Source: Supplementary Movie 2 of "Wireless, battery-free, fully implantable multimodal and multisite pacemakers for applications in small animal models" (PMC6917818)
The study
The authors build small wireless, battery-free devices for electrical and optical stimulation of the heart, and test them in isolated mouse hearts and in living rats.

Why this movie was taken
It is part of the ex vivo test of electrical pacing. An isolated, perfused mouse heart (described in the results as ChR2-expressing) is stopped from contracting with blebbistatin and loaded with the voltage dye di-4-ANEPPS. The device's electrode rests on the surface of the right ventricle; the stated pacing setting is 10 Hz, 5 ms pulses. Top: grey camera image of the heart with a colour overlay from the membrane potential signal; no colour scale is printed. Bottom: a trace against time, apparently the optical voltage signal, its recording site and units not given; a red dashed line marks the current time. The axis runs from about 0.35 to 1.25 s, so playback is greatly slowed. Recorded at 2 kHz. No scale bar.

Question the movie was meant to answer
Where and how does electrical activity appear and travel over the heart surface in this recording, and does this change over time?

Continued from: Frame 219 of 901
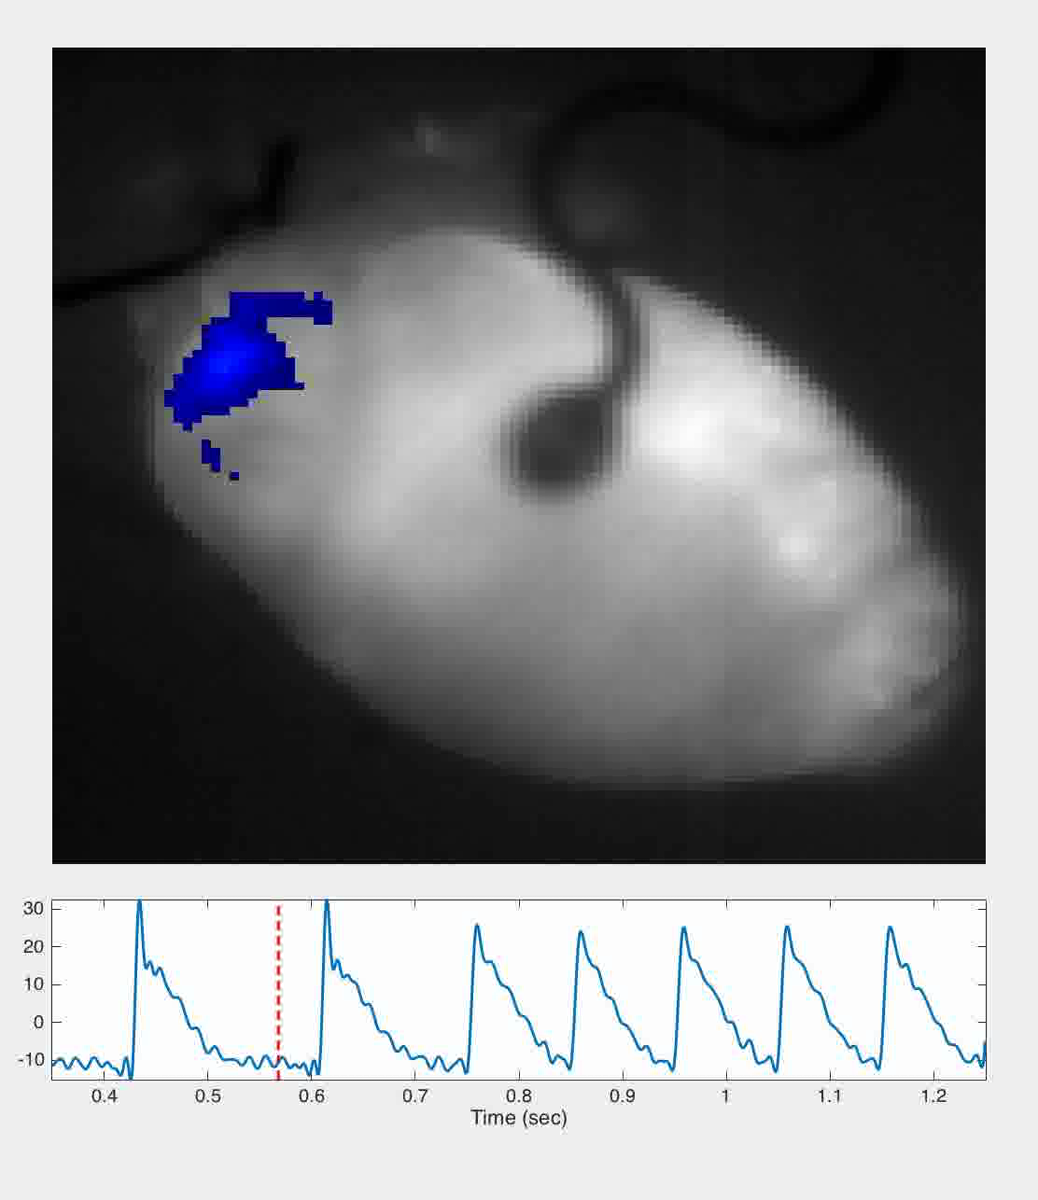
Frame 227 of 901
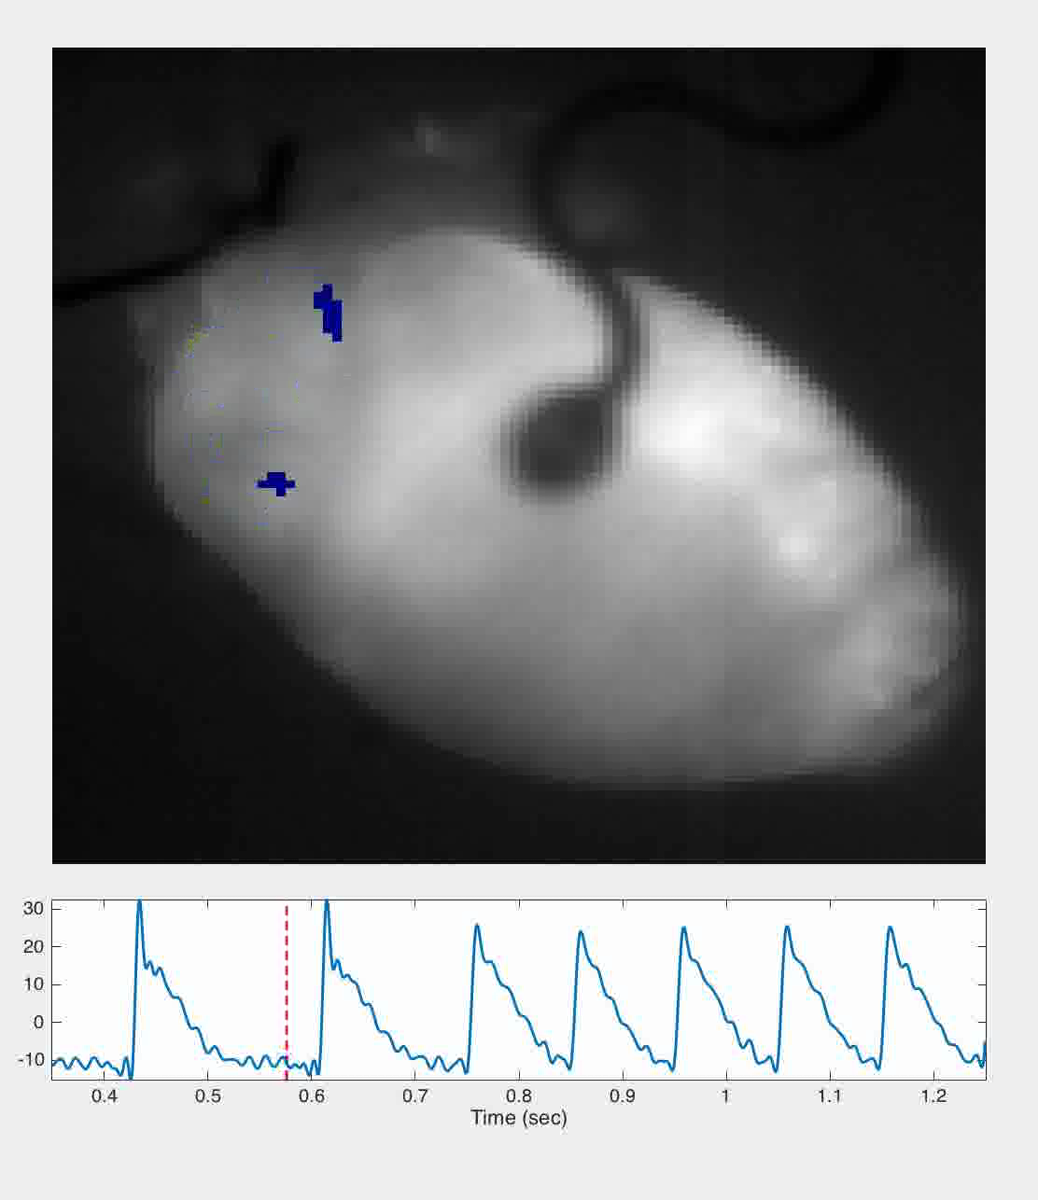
The atrium has fired and largely recovered in about 8 ms, while the ventricles stay at rest, so the second beat repeats the sequence of the first. Depolarisation starts in the upper outer atrium at 0.568 s and fills nearly all the visible atrial tissue by 0.569 s. That is too quick to trace a clear front, and smoothing and the display threshold probably exaggerate the speed.

Recovery shows the order better. By 0.572 s the outer edge is falling below threshold while the lower atrium and the side facing the ventricle are strongest. By 0.573 s mainly a band along the atrioventricular border remains, and by 0.576 s only two specks. Cells that fire first probably repolarise first, which suggests the impulse crossed toward the ventricles as well as downward.

Again nothing crosses that border on the surface. With the ventricular upstroke still about 30 ms away, the impulse is probably delayed in the AV node. The electrode's surroundings stay silent, so the device is not driving this beat so far.

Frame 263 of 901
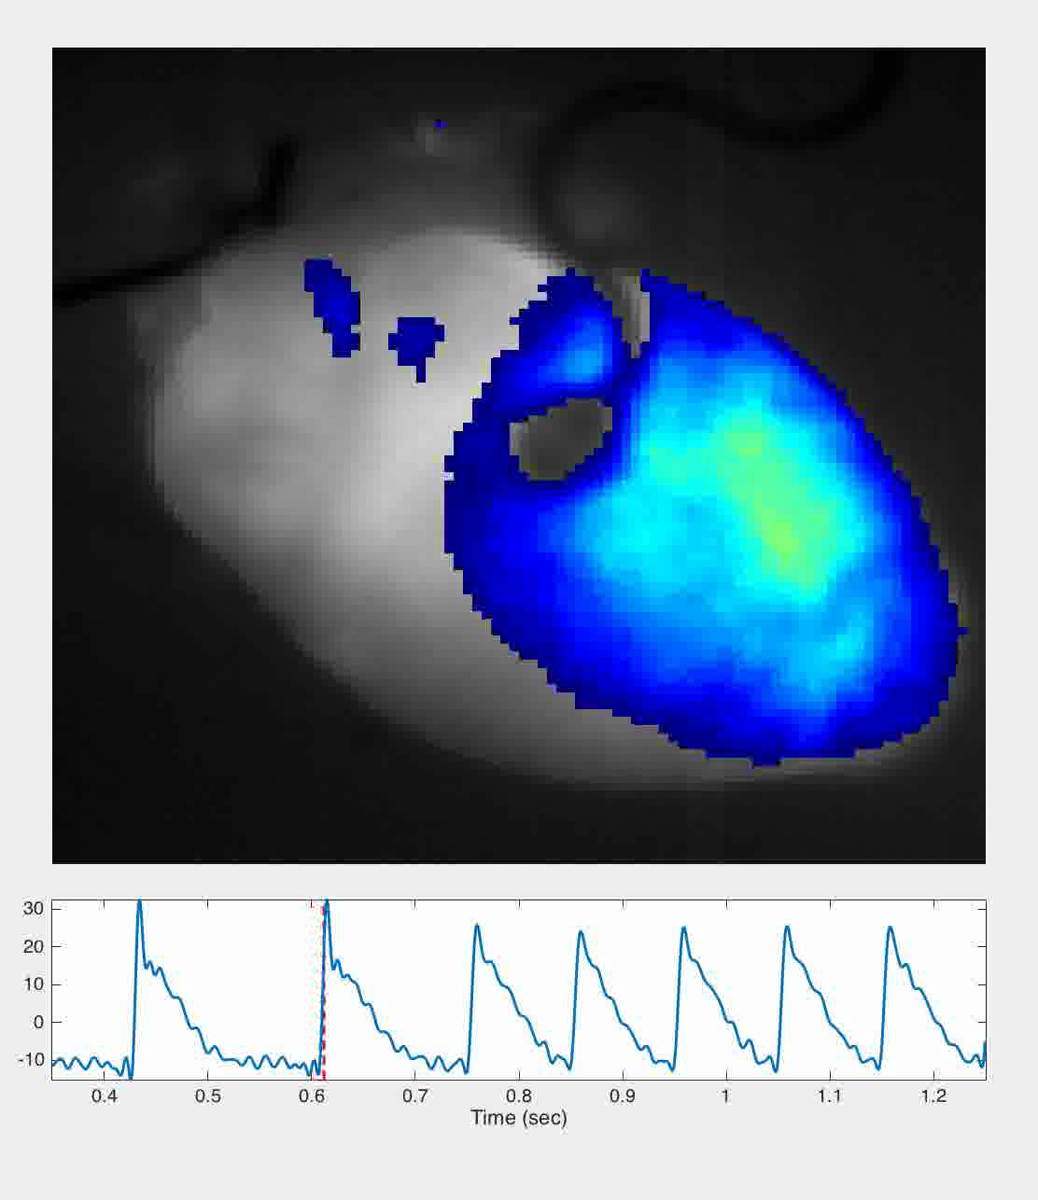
The second ventricular beat has begun, again in muscle apical of the electrode, so the conduction system is probably still driving the heart. The ventricles stay silent through 0.606 s, about 38 ms after atrial onset, while the impulse is presumably held in the AV node and His-Purkinje fibres. By 0.612 s, on the trace's upstroke, the apical half has depolarised, strongest well apical of the pad and fading toward the base, which is still mostly below threshold.

This repeats both the atrial lead and the apical start of the first beat, as expected if the same Purkinje routes deliver each sinus impulse; a chance ectopic focus would hardly keep that timing. Muscle around the pad is only weakly depolarised. A small separate peak beside it, toward the base, could be another breakthrough, but the lead's shadow may simply split one active area. The two small patches near the atrioventricular border are too weak to call early basal activation.

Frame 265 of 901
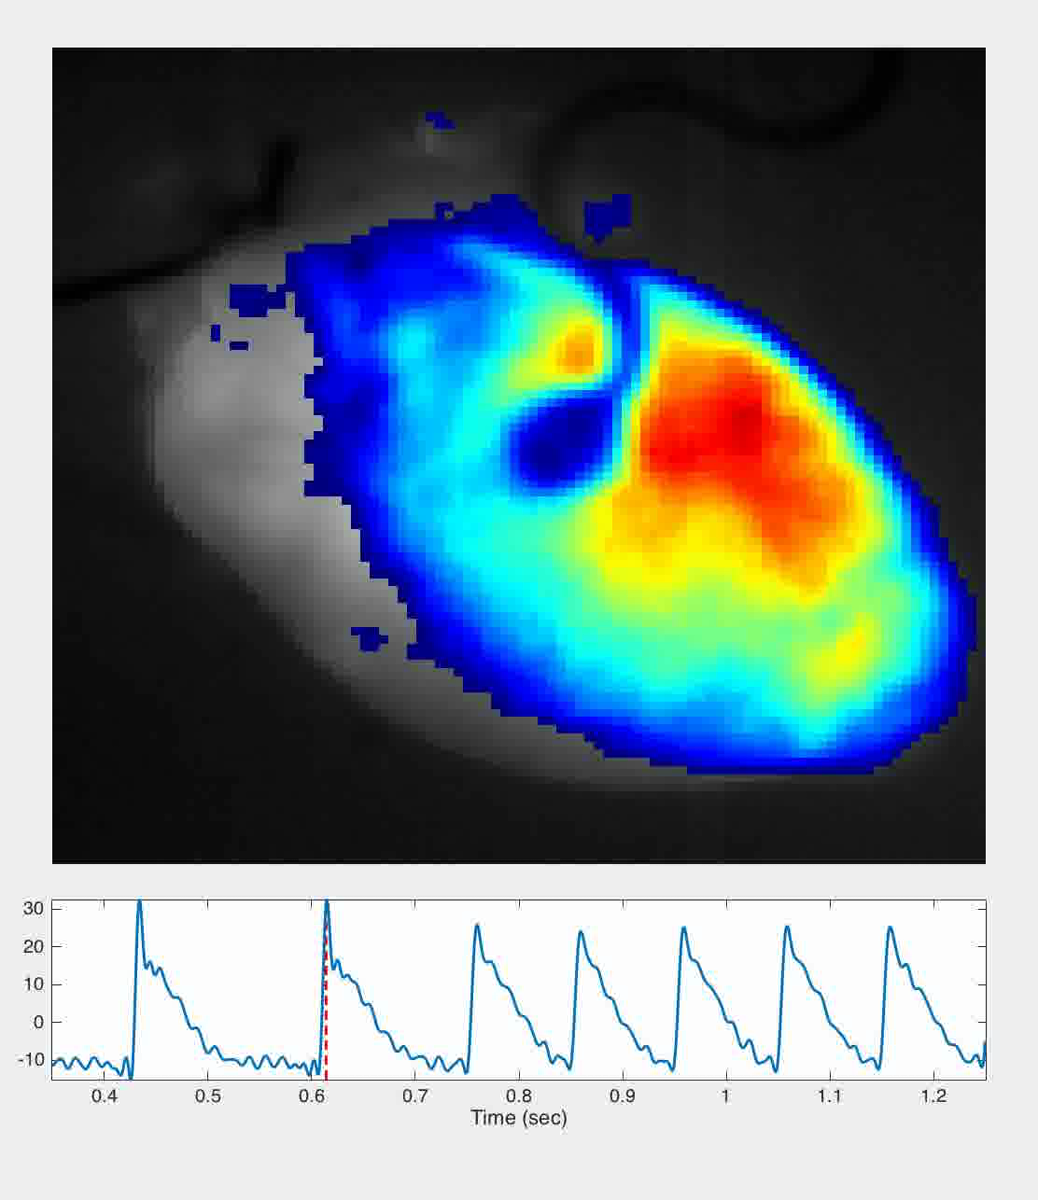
The second beat is now sweeping from the apical half to the base, again too quickly for a wave from one point and probably carried by Purkinje fibres. In about 2 ms, to 0.614 s, depolarisation spreads past the pad to the atrioventricular border as the trace nears its peak. Signal also rises steeply in muscle already marked, so many cells are in their sodium-driven upstroke at once. The strongest area shifts toward the pad, as expected if muscle nearer the base fires slightly later.

The peak on the pad's basal side rises together with the muscle across the lead, and signal dips along the lead between them, so shadowing of one active region now looks likelier than a separate breakthrough. The early patch nearer the pad, which I dismissed as too weak, sits where basal muscle now has a local peak, so it may have been real early activation. The tissue still unmarked beyond the base is mostly the atrium, already recovered from its own beat, so the depolarisation ends close to the atrioventricular border as in the first beat; the far flank is again weak.

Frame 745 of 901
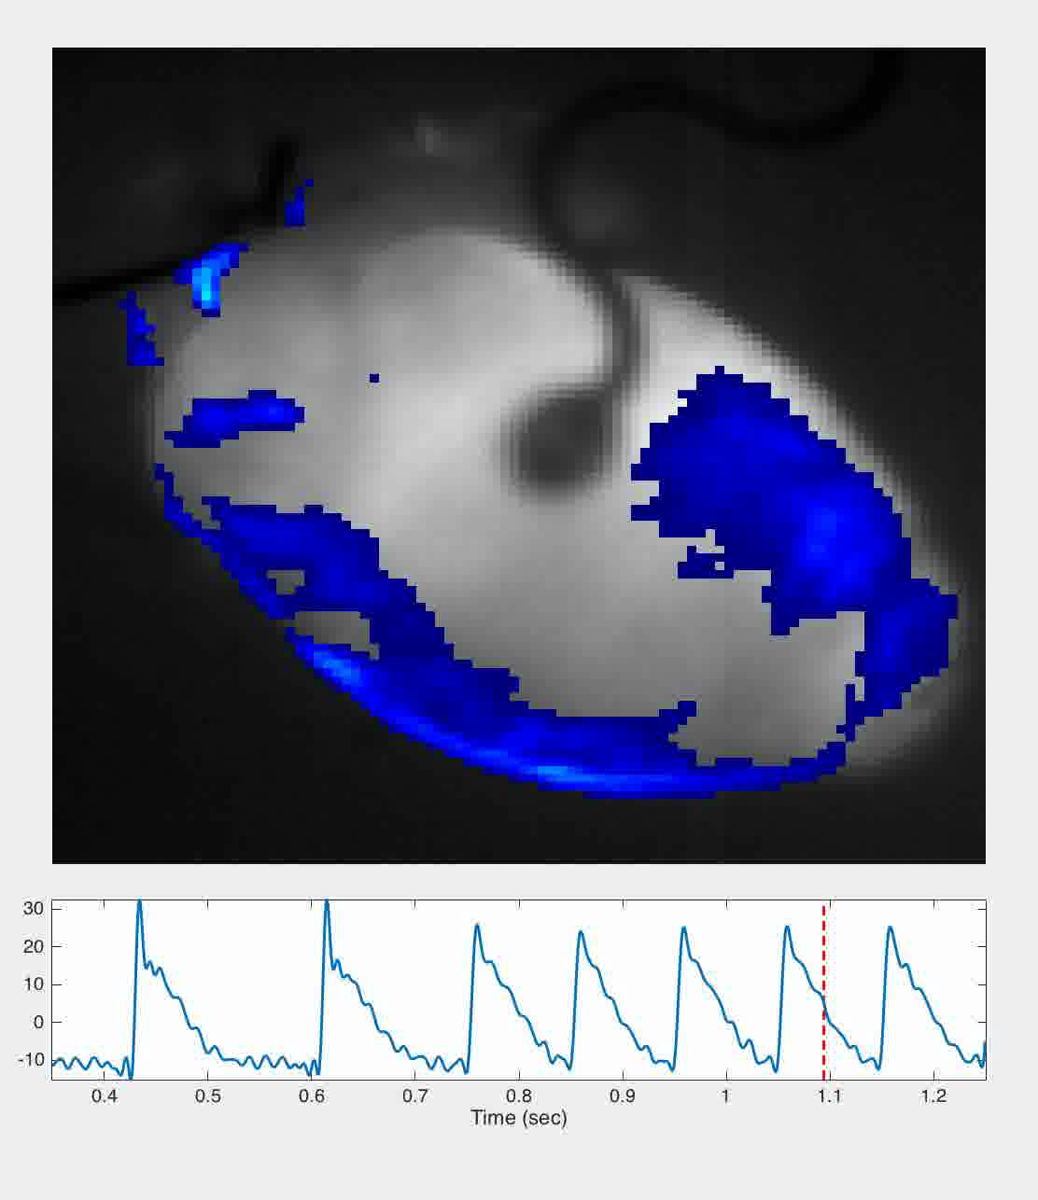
The electrode has taken over the ventricles, while the atrium goes on firing more slowly. After the second beat recovers, a third atrial wave starts at about 0.746 s, 182 ms after the last. Ventricular muscle around the pad then fires by 0.754 s, much too soon for AV conduction, which took over 40 ms before. That pattern returns near 0.853, 0.953 and 1.053 s, so the first pulse seen to capture already drives the beat.

A captured pulse probably opens sodium channels under the pad, and gap junctions pass the current through working myocardium. The sweep takes about 8.5 ms instead of 3, and the apex, early in sinus beats, now fires about 8 ms after the pad's surroundings. Spread looks faster toward the flank than toward the apex, as expected if it follows fibre direction, though the heart's curvature also matters. The slower trace upstroke fits: in mouse hearts, slower conduction slows optical upstrokes (PMC6798176). By 1.094 s muscle around the pad has recovered before the apical muscle.

A fourth atrial wave, at 0.916–0.926 s, shows that paced beats do not enter the atrium one-for-one. It comes about 15 ms early and reaches the upper atrium last, so a shifted pacemaker or one backward-conducted beat is possible. The pulse near 0.952 s captures before its impulse could emerge from the AV node.

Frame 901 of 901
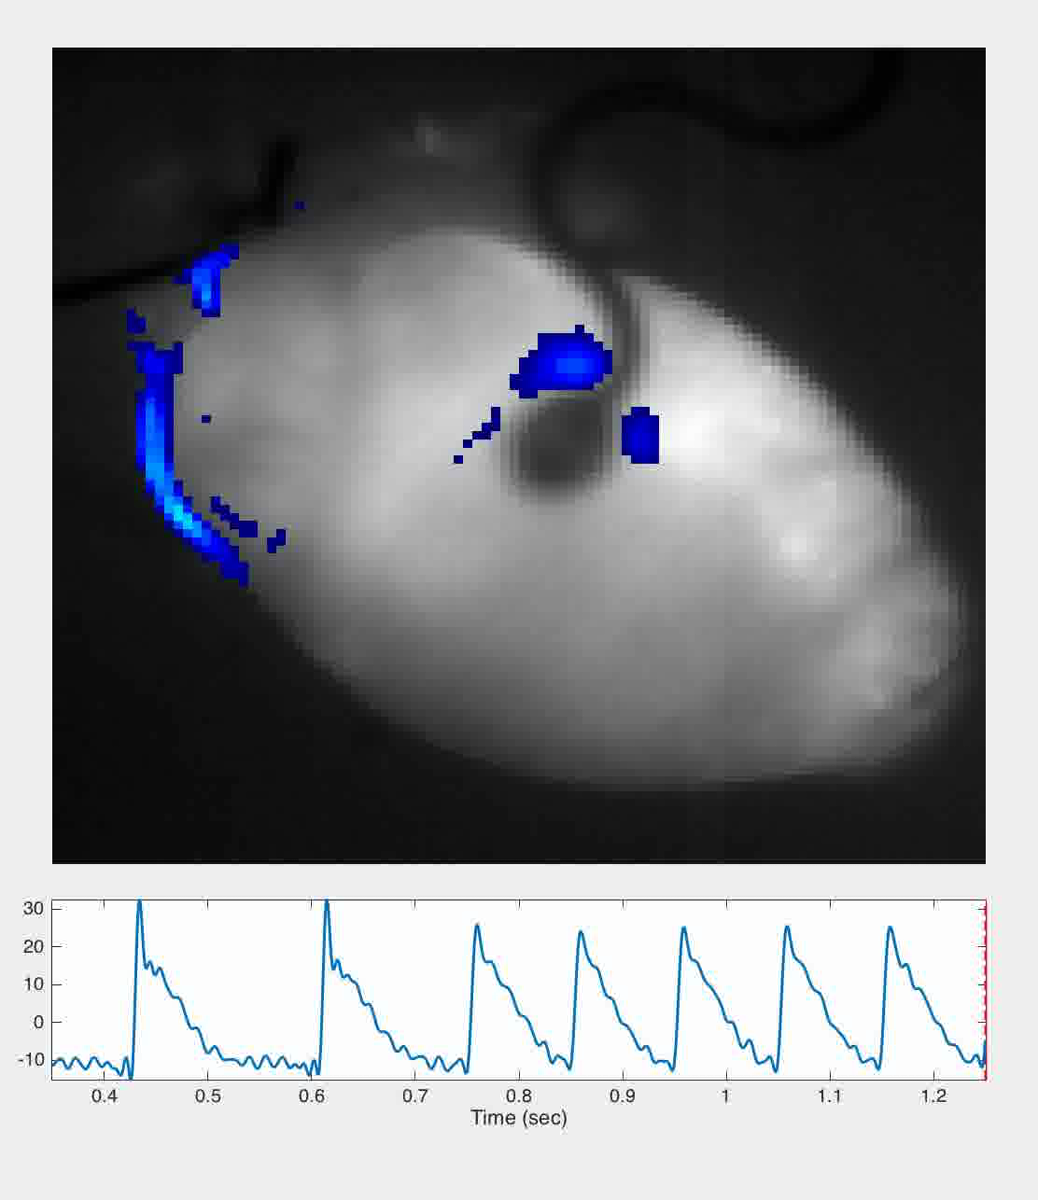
The electrode still sets where each ventricular beat begins, although the atrium fires once more. Atrial muscle depolarises from its outer side toward the ventricle between about 1.106 and 1.116 s, about 190 ms after the previous wave. With the earlier lag of 42–44 ms, its impulse should have excited apical muscle near 1.152 s. Instead a small area beside the pad fires at 1.150 s, and apical muscle follows only at 1.156–1.161 s, with the same delay from the pad as in earlier paced beats. The atrial impulse was therefore delayed or blocked, probably in an AV node left partly refractory by backward entry of the preceding paced beat.

At 1.250 s the pad's basal side fires again, with a second patch on its apical side, while all other ventricular muscle rests. Two matching starts 100 ms apart are strong evidence of capture at 10 Hz. Earliest firing under the pad itself is hidden.

Excitation covers most of the visible ventricles by 1.162 s. By 1.188 s much muscle on the pad's basal side has recovered while the apical half stays depolarised, and by 1.212 s the ventricles are below threshold. Nearly 40 ms of rest probably lets sodium channels recover, so every pulse can capture. The signal along the outer atrial edge persists long after the brief atrial wave and alternates with the flank's rim, so it is probably residual motion.

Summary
Sinus impulses drove the first two beats; the implanted electrode then took over the ventricles, while the atrium kept firing at its own, slower rate. At 0.386 and 0.568 s atrial muscle at the base depolarised and mostly recovered within about 10 ms. About 43 ms later, a delay expected from slow AV nodal conduction and close to the PR interval of perfused mouse hearts (47 ms, PMC10663365), the ventricles fired first toward the apex (by 0.430 and 0.612 s). Most ventricular muscle fired within about 3 ms, probably because Purkinje fibres delivered the impulse to many sites; a first breakthrough near the apex is usual in the mouse left ventricle (PMC7957598). Recovery had a fast first step and a slow end, fitting transient outward and then delayed potassium currents known from mice, and took about 80 ms.

From the third beat, at 0.754 s, to the end, beats come every 100 ms. Activation starts around the pad, takes about 8.5 ms to cross the ventricles and reaches the apex about 8 ms after the pad's surroundings, as expected when current passes through gap junctions in working muscle. The muscle repolarised before the next pulse, so each could capture. Three more atrial waves, near 0.750, 0.918 and 1.110 s, did not follow the 10 Hz rhythm. Wherever rims light up, residual motion may contribute.

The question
The movie answers this clearly. In sinus beats, activity runs from atrium (frames 37–49 and 219–227) to the apical half of the ventricles (81 and 263), then to the base (83 and 265). In paced beats it starts at the electrode (frames 405, 505, 603, 703, 801 and 901), and the apex joins late. The switch occurs at the third beat, whose atrial wave (397–403) precedes the paced onset by only a few milliseconds. Atrial waves at 565–577 and 757–769 show that the atrium was not captured at 10 Hz. Paced spread looks faster toward the flank than toward the apex, which suggests anisotropic conduction. No stimulus marker is shown, the pad hides the earliest tissue, and conduction velocity cannot be measured without a scale bar.

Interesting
First, the two chambers are largely dissociated during pacing. Atrial intervals are about 182, 182, 168 and 190 ms, and no atrial wave is matched to each paced beat. The wave at 0.918 s is early and reaches the upper atrium last, unlike the others, so it could be a shifted pacemaker or one beat conducted backward from 0.853 s. The wave at 1.110 s should have excited apical muscle near 1.152 s, but this muscle followed the pad's wave instead. Concealed backward entry into the AV node would explain that block or delay. A His electrogram, and pacing with AV block, would tell.

Second, paced beats have a lower, slower trace peak and lose the sharp early notch. Peaks at single display points also fall, by about a fifth, so averaging over a wide trace area is not the whole cause. Slower local conduction probably contributes, since it slows optical upstrokes in mouse hearts (PMC6798176), though the shorter intervals could alter sodium or transient outward current. I am moderately sure. Pace the atrium at 10 Hz and compare.

Third, the flank's rim signal follows every beat with a delay, is strong after the first paced beat, weakest after the second, and then recovers fully by the last. If it is residual contraction, it may reflect incomplete calcium-release recovery after the sudden rate rise, followed by adaptation. This is a weak guess. Test with ratiometric voltage imaging, calcium dye and motion tracking.

